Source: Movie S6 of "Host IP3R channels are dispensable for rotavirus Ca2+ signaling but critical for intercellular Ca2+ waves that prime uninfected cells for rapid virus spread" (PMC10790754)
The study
The authors film calcium in cultured cell monolayers, with and without rotavirus, and alter host calcium channels and receptors to ask how calcium signals within and between cells relate to virus replication and spread.

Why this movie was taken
It is a test of an engineered cell line, with no virus mentioned. Both panels show monolayers of LLC-MK2 cells (rhesus monkey kidney) expressing the cytosolic calcium sensor GCaMP6s (green, brighter when calcium rises). Left: the parental line. Right: the same line transduced with lentivirus to stably express human P2Y1, a cell-surface receptor for ADP. Both are treated with ADP (25 nM in the matching figure; the caption gives no dose). Widefield fluorescence; the printed clock runs from 0.0 to 2.0 min over 61 frames, about 2 s per frame if evenly spaced. The moment of ADP addition is not marked in the frames supplied; the methods describe a 30 s baseline before agonist. Scale bars 50 µm.

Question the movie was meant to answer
Does GCaMP6s fluorescence in each cell line change during the ADP treatment, and if so when, where and in which cells?

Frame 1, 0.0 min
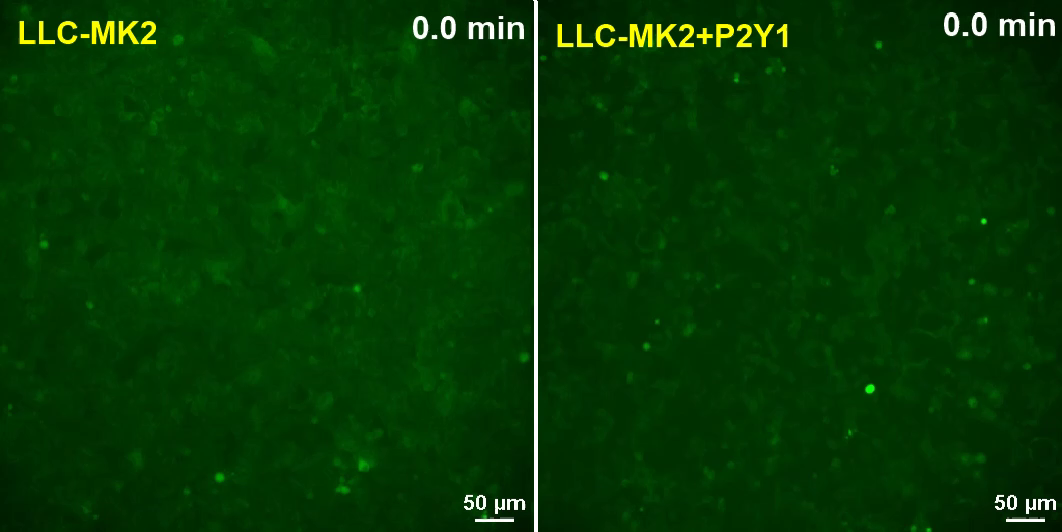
Both monolayers are at rest, with cytosolic calcium low in nearly every cell: GCaMP6s is so dim that most cell outlines barely separate, even in the close-up of the P2Y1 line. Resting epithelial cells are known to hold cytosolic calcium near 100 nM, because SERCA pumps load it into the ER and plasma-membrane pumps export it.

The experiment asks whether a single added receptor lets these kidney cells convert extracellular ADP into a calcium signal. In other cells, ADP-bound P2Y1 activates Gq and phospholipase C-β, producing IP3, which opens IP3 receptors on the ER; calcium floods the cytosol within seconds, then pumps clear it, sometimes with store-operated entry prolonging the rise. Both lines presumably share this downstream machinery, so the parental cells test whether endogenous receptors suffice to detect ADP.

A few small, rounded, bright cells stand out in both monolayers. They are probably dying or loosely attached cells with high calcium or concentrated sensor, though one frame cannot exclude spontaneous signalling. The parental monolayer looks slightly brighter, but GCaMP6s is a single-wavelength sensor, so expression or exposure could explain that; each line is best judged against its own baseline. Nothing here yet indicates a response to ADP.

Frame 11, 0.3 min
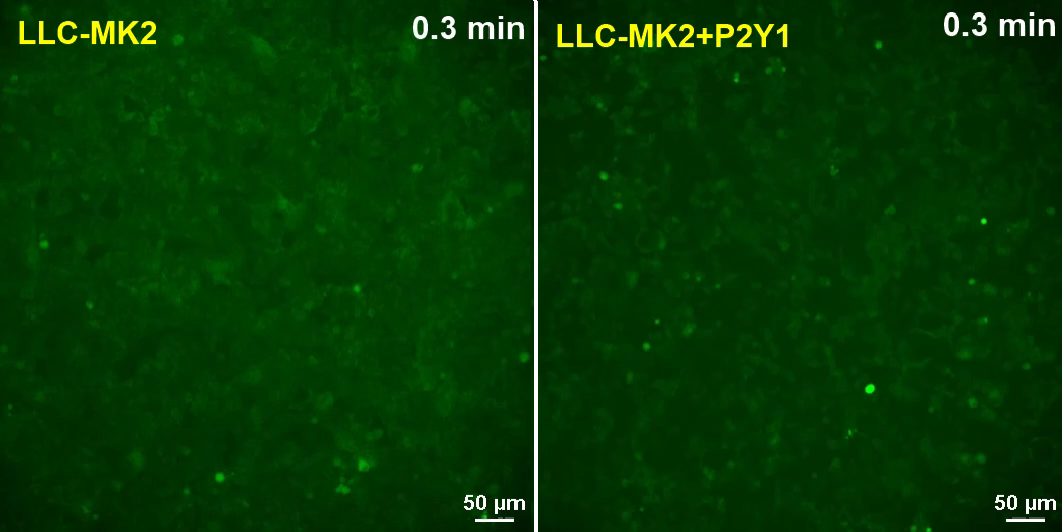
Both monolayers remain at resting calcium, except for one brief, isolated signal in the P2Y1 line. There, a compact spot about 10 µm across brightens within one frame at about 0.1 min, some 40 µm from one of the persistently bright rounded cells. It holds for about 10 s and then falls quickly, so that by 0.3 min about half the rise is gone. A much fainter spot appears just beside it, but the surrounding cells stay dim, so no wave spreads through the sheet.

The fast rise, short plateau and fall fit a spontaneous calcium transient: probably a short release from the ER or an entry event in one small or rounded cell, then cleared by SERCA and plasma-membrane pumps. A drifting bright cell is less likely, because the spot rises and dims in place.

This is probably not the ADP response. Agonist in the bath should reach many receptor-bearing cells nearly together, and the methods' 30 s baseline would still be running. The steady bright rounded cells are not visibly signalling, which could mean damaged cells or simply concentrated sensor.

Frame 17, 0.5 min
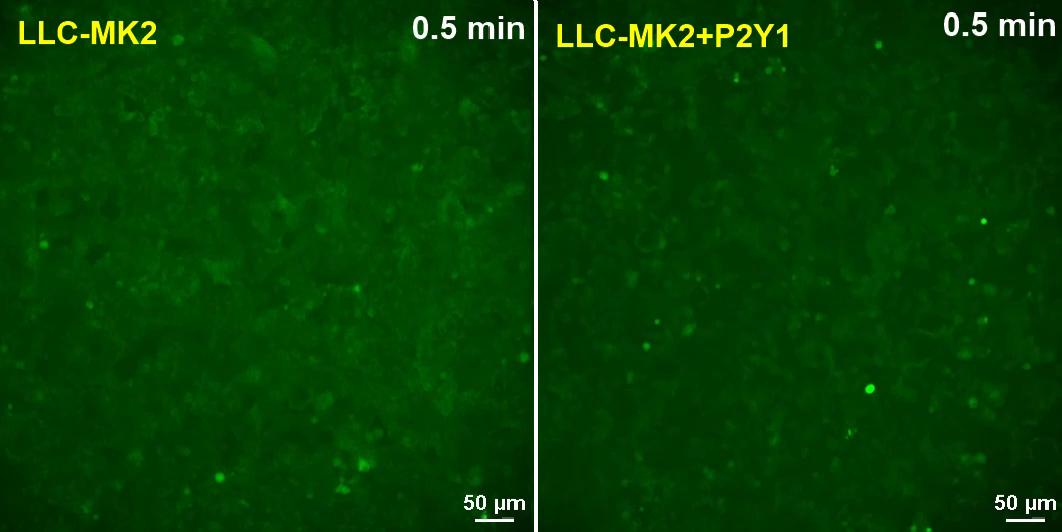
Neither monolayer has mounted a recognisable calcium response by 0.5 min. The cells stay near resting calcium through almost the whole interval, and the isolated transient in the P2Y1 line has not recruited the surrounding sheet, which supports reading it as a local, spontaneous event.

At the very end, GCaMP6s images of both lines lift slightly within about one frame. The lift is diffuse, with no cells brightening against their neighbours, and the parental cells share it. Receptor-driven release should instead fill individual cells, usually with somewhat different delays and amplitudes. A change in background light, perhaps from someone adding ADP at the end of the 30 s baseline, is therefore more likely than calcium release, though a very early, weak rise cannot be excluded from one frame.

If ADP is arriving now, it must still mix and bind before Gq, phospholipase C and IP3 can open ER stores, so the next several seconds are the informative ones.

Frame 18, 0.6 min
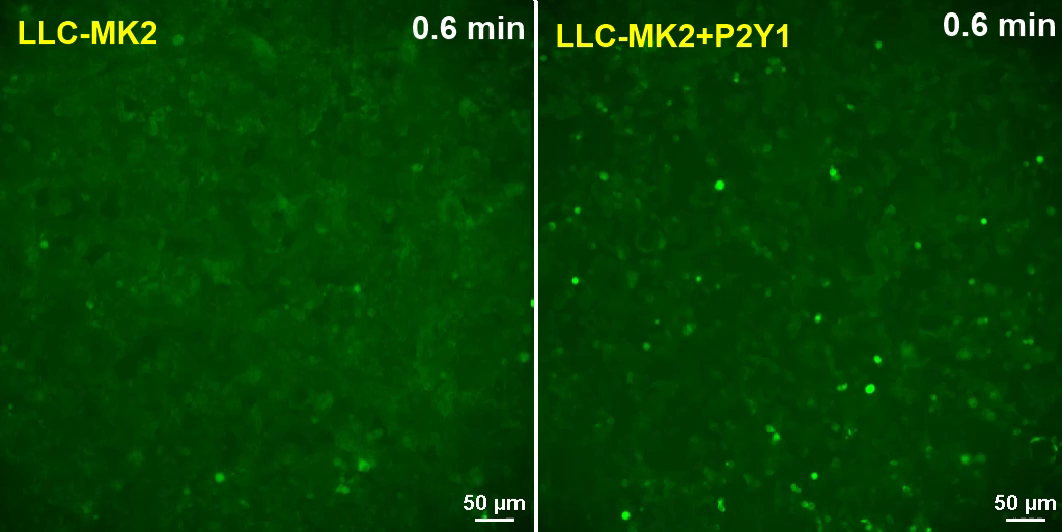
The P2Y1 line has begun to respond: a few dozen separate cells raise cytosolic calcium within about 2 s, while the parental sheet shows no cell brightening. The bright spot at the extreme edge of the parental panel, against the divider, is probably a P2Y1 cell in a sliver of the neighbouring image, so it is not counted as parental. This timing, just after the expected 30 s baseline, fits ADP arriving and P2Y1 driving Gq, phospholipase C and IP3-triggered ER release, though GCaMP6s reports only the final calcium rise.

The responders are scattered across the field with quiet cells between them, and no front links them. That argues for each cell sensing ADP directly rather than passing a wave to its neighbours. Their uneven start probably reflects different receptor levels after lentiviral transduction, a low ADP dose, or incomplete mixing. Most are compact, perhaps small or rounded cells in which the sensor signal is concentrated.

Some sites that were already faintly visible brighten in place, including a curved cell margin, so drifting debris cannot explain everything. Disturbance from adding fluid is less likely if both lines were treated alike. Most of the P2Y1 monolayer has yet to respond.

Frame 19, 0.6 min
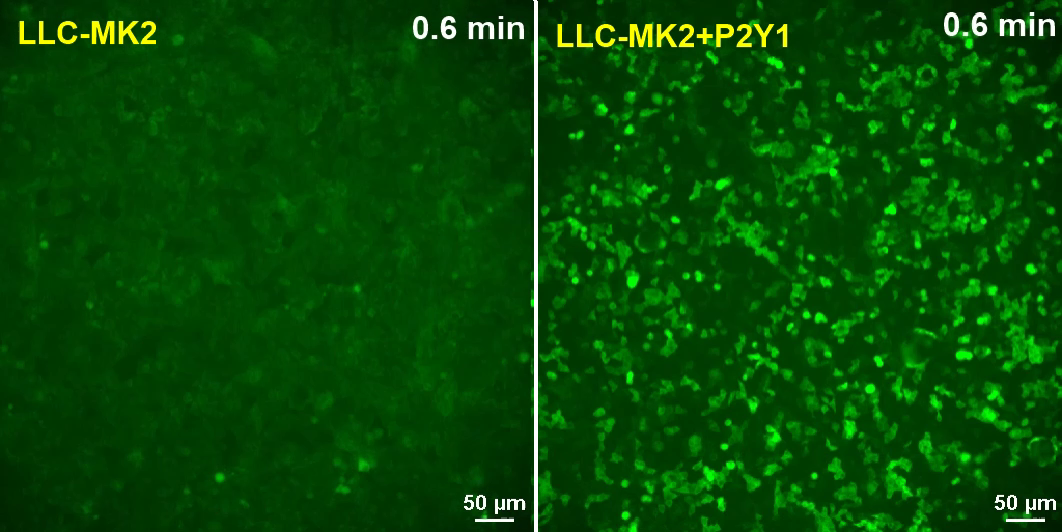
The P2Y1 line now responds en masse: within a few seconds at most, since both frames read 0.6 min, cytosolic calcium rises in hundreds of cells across the whole field, while parental cells stay at baseline. If both lines received ADP alike, the added receptor is what makes these cells sensitive to this dose.

The near-simultaneous rise, with no travelling front, strengthens the case for direct ADP sensing by each cell. Such a steep onset fits IP3 receptors opening cooperatively, because calcium they release helps open more of them, although entry across the plasma membrane is not excluded. The earliest cells probably just crossed that threshold first.

Irregular, flattened cells and contiguous patches now join in, so my impression of mainly compact, rounded responders described only the first ones. Dark gaps persist, perhaps cells with little receptor or sensor, or slower responders. Patches may be sister cells sharing receptor level, though local coupling could contribute.

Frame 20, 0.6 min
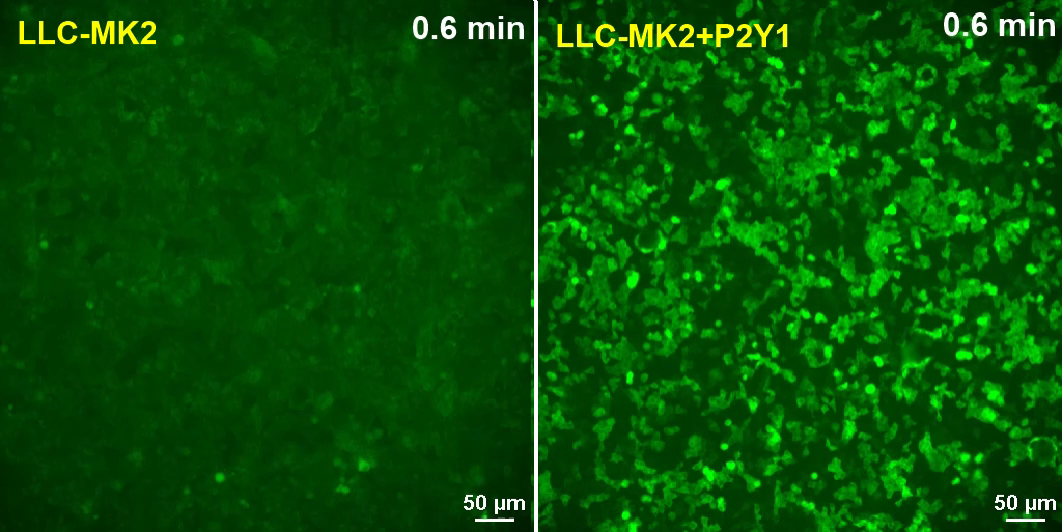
The P2Y1 line is still recruiting cells: within about one frame, many that had been dark raise cytosolic calcium, and scattered responders become broad, contiguous patches. At least some of the earlier gaps were therefore slower responders rather than cells without receptor or sensor. Parental cells show no response.

Late joiners are mostly flattened sheet cells, dimmer than the compact early ones. Probably they carry less receptor and take longer to build enough IP3 to trigger ER release, though thinner cells also hold less sensor in the light path. Recruitment occurs beside active cells but also at separate sites, so ADP acting on each cell remains the main explanation. Patch growth leaves room for local help, such as IP3 or calcium passing through gap junctions, or released ATP/ADP.

Early responders stay bright, but one interval is too short to tell a sustained rise from a peak, and the strongest cells may be holding this high-affinity sensor near saturation. Sizeable areas remain silent.

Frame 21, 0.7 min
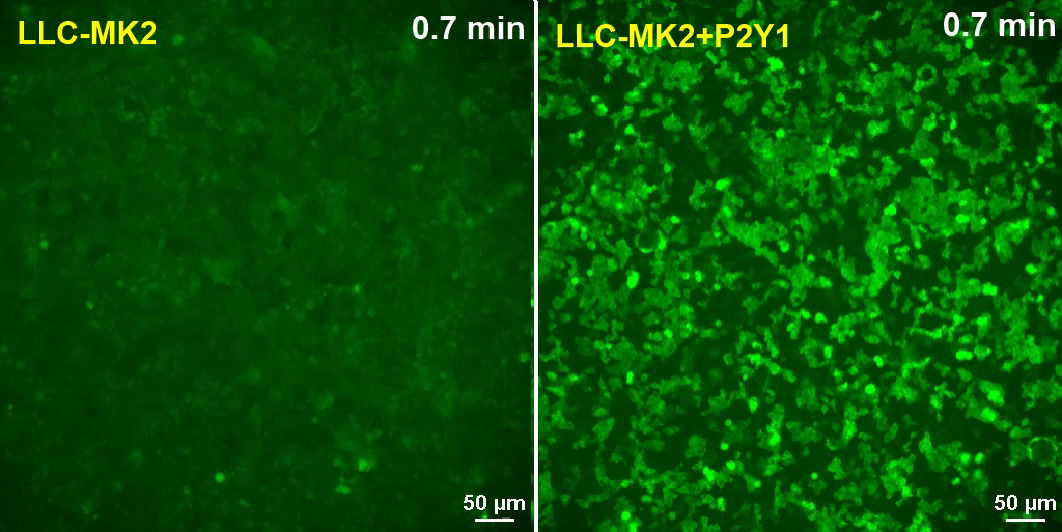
Calcium release in the P2Y1 line is nearing its peak: the pattern of active cells is largely set, and recruitment has slowed to filling in. Dim sheet cells brighten at patch edges and in some gaps, and one compact cell beside a large patch switches on from near darkness, so compact shape does not guarantee an early response. Cells near threshold are probably still building enough IP3 to open their stores.

Most early responders hold their signal, while a few small, isolated ones look slightly dimmer, perhaps because SERCA and plasma-membrane pumps are beginning to outpace release. One interval is too short to call that recovery.

Patches grow only a little at their margins and sizeable silent areas persist beside active cells, so any cell-to-cell spread is limited. Those silent cells may lack sufficient receptor or sensor. Parental cells show no response, so their delay is now several seconds longer than that of most P2Y1 responders.

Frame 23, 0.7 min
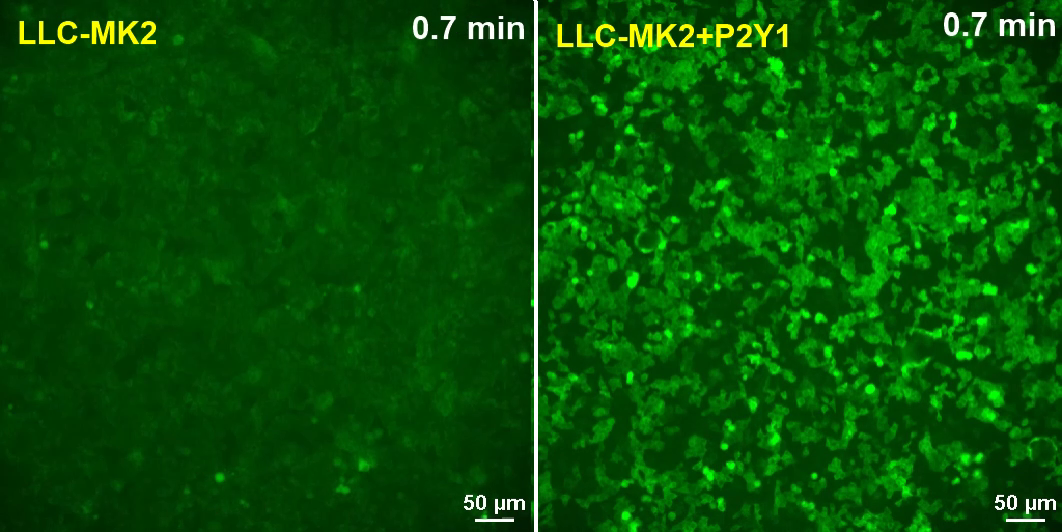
The P2Y1 line has passed from recruitment to the start of recovery: over roughly 4 s, cytosolic calcium begins to fall in many active cells while the last responders are still joining. Broad patches and several compact cells dim modestly but progressively, which supports the earlier hint of recovery. Faint sheet cells brighten in gaps and at patch margins over the same interval, so uniform bleaching or a dimmer lamp does not explain the change.

Clearance by SERCA and plasma-membrane pumps is probably now outpacing release, as ER stores partly empty and high calcium inhibits IP3 receptors. Because GCaMP6s binds calcium tightly, free calcium may fall some way in the strongest cells before their signal follows. The brightest compact cells remain strong, perhaps from saturated sensor or continuing release.

The large silent areas persist without an advancing front, so active neighbours still fail to recruit most of them. Parental cells show no response.

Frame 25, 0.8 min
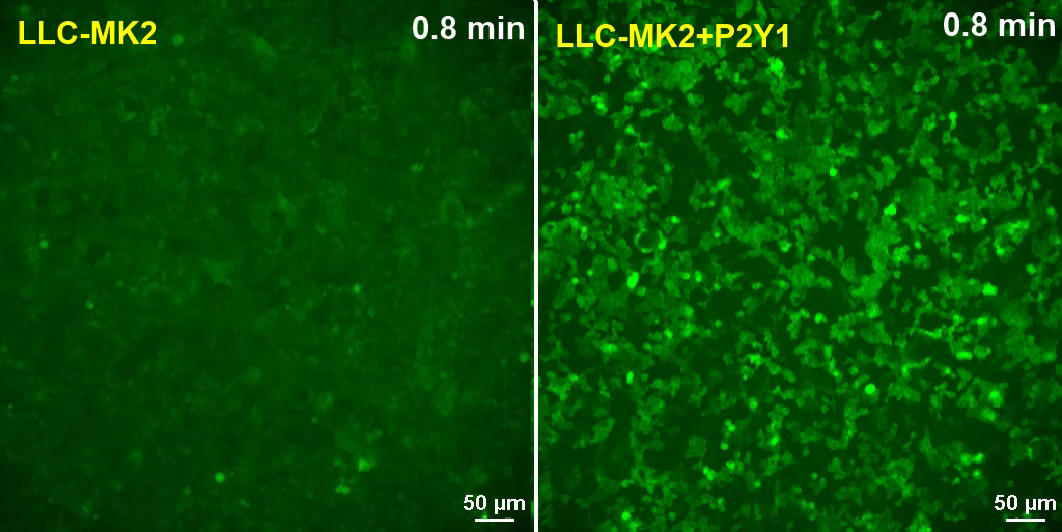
The P2Y1 line is now mainly in recovery: over about 4 s the typical responder drops from about 85 to 70% of its peak signal, and only a few late cells still rise. Flattened cells in the broad patches dim gradually while keeping their outlines, so the same cells that responded are now clearing calcium.

The decline is much slower than the onset, which recruited most responders within a few seconds. That asymmetry fits regenerative release through IP3 receptors followed by slower pumping. Sensor lag contributes little, because purified GCaMP6s loses its signal with a half-time under a second (PMC5138832), though its high affinity can hold strong cells near saturation. Continued ADP, residual IP3 or store-operated entry may also be slowing the return, but the sensor cannot separate these.

Several compact cells remain very bright, so recovery is uneven. No cell clearly re-fires, and most silent areas stay silent, which further weakens the idea of substantial relay between neighbours. Parental cells still show no response.

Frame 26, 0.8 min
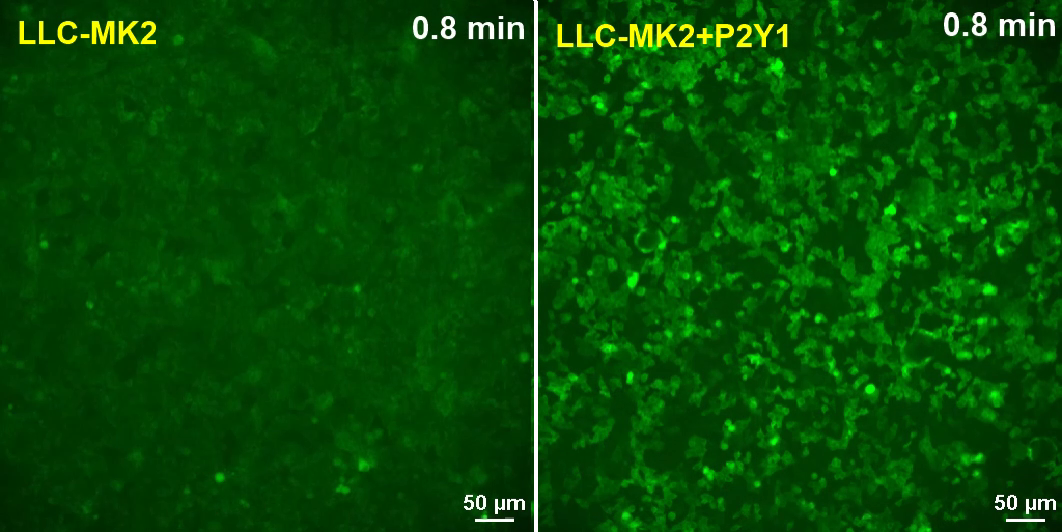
The P2Y1 line keeps clearing cytosolic calcium, with little else changing over these few seconds. Flattened cells in most patches dim slightly again, and several compact cells that had stayed very bright now fade too, while a few others barely change. Recovery is therefore reaching the strongest responders, but unevenly. Those cells may have released more calcium or held the sensor near saturation, so that their fall became visible later. Differences in pump activity or continuing IP3 production could give the same pattern.

Nearly all active cells are still well above their resting signal, and I see no re-firing, so there is no sign yet of calcium oscillations. The silent areas remain dark, with active cells along their edges. Because parental cells stay at baseline throughout, the decline looks specific to the cells that responded, as expected for clearance rather than a shared change in illumination.

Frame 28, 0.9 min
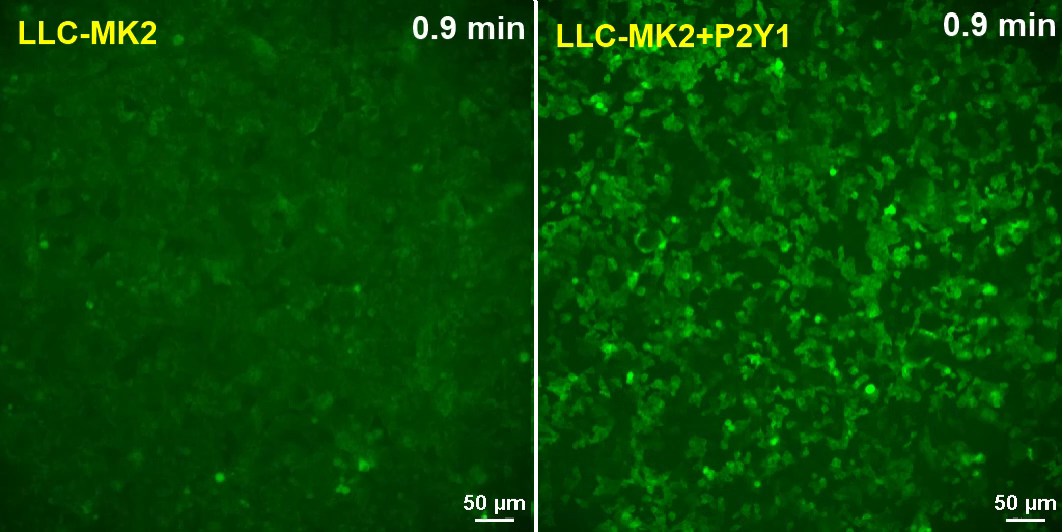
The P2Y1 line continues its slow, field-wide recovery: over about 4 s, cytosolic calcium falls another small step in most active cells, and none clearly switches on or re-fires. Broad patches of flattened cells dim while keeping their outlines. Several compact cells fade more visibly, yet the brightest one beside the large central patch barely changes, so recovery remains uneven between close neighbours, as expected if each cell's own release and pumping set its pace.

Most responders are still well above rest some 15 to 20 s after the main onset. In other cells GCaMP6s typically loses its signal within a few seconds once calcium drops, so sensor lag alone probably no longer explains this plateau-like tail, though saturation could lengthen it. Continuing IP3 production with ADP present, or store-operated entry, is a likely contributor. Silent areas stay silent, and parental cells stay at baseline.

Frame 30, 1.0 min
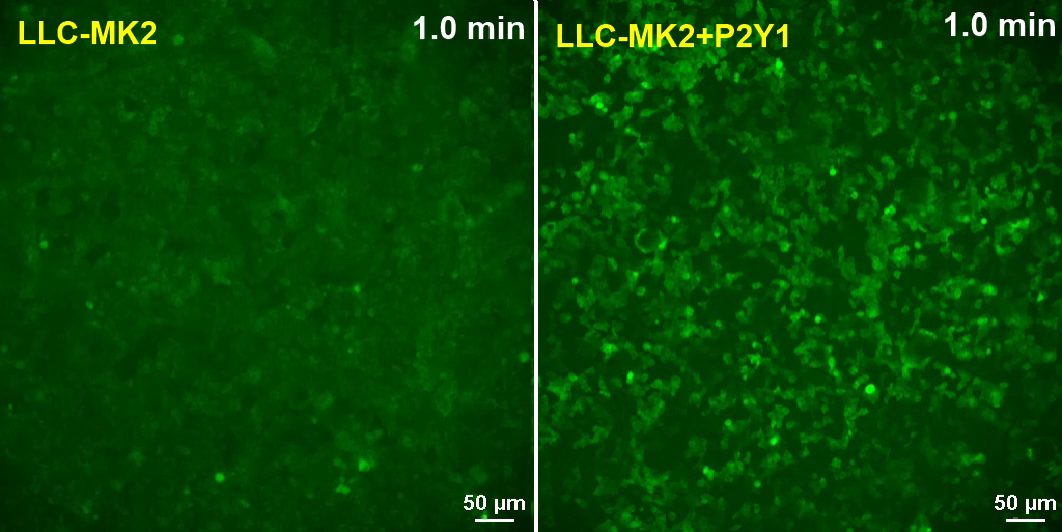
The P2Y1 line keeps clearing cytosolic calcium, and the decline now reaches one of its strongest holdouts, while the first few cells begin to rise again. The very bright compact cell beside the large central patch, which barely changed in the last interval, fades clearly over these 4 s, and flattened cells across the field dim by another small step. The holdout's late fall fits either longer calcium release or a sensor held near saturation until free calcium dropped far enough to register; brightness alone cannot separate these.

About five small cells in separate places turn upward instead. Each had responded to the first stimulus and fallen to roughly half its peak or less before brightening within one or two frames. That is early re-firing, probably another release driven by remaining IP3, although calcium entry would look the same. They are too few and too scattered to reverse the sheet's decline.

Most responders remain above rest, so the slow tail persists with no synchronous second release. Large silent areas are still not recruited, and parental cells show no response, which continues to tie the response to the added receptor.

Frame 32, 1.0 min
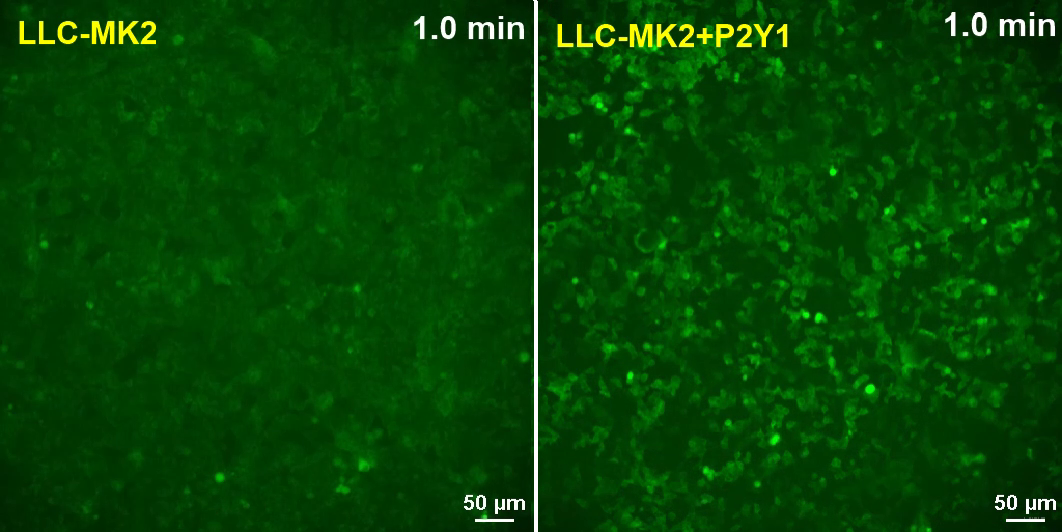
The P2Y1 line keeps clearing cytosolic calcium overall, but about a dozen scattered cells now run against the trend. The most conspicuous are two neighbouring compact cells near the middle of the field. One rises within about one frame from a signal that had fallen to about a third of its first peak; the other, which had fallen to about half, jumps back one frame later. Others brighten in the lower middle and along the right and left margins. Meanwhile flattened cells across the sheet dim another small step, and a strong compact responder near the top of the field fades sharply.

Local rises during general decline cannot come from a shared change in light. Nearly all these cells took part in the first response, so they are releasing or admitting calcium again: with ADP probably still present, leftover IP3 may trigger a second release once stores partly refill. That they are cells which first responded and recovered makes simple damage less likely. The central pair's near-coincident rise hints at local coupling, but surrounding cells do not join, so this is no spreading wave. Parental cells show no comparable events.

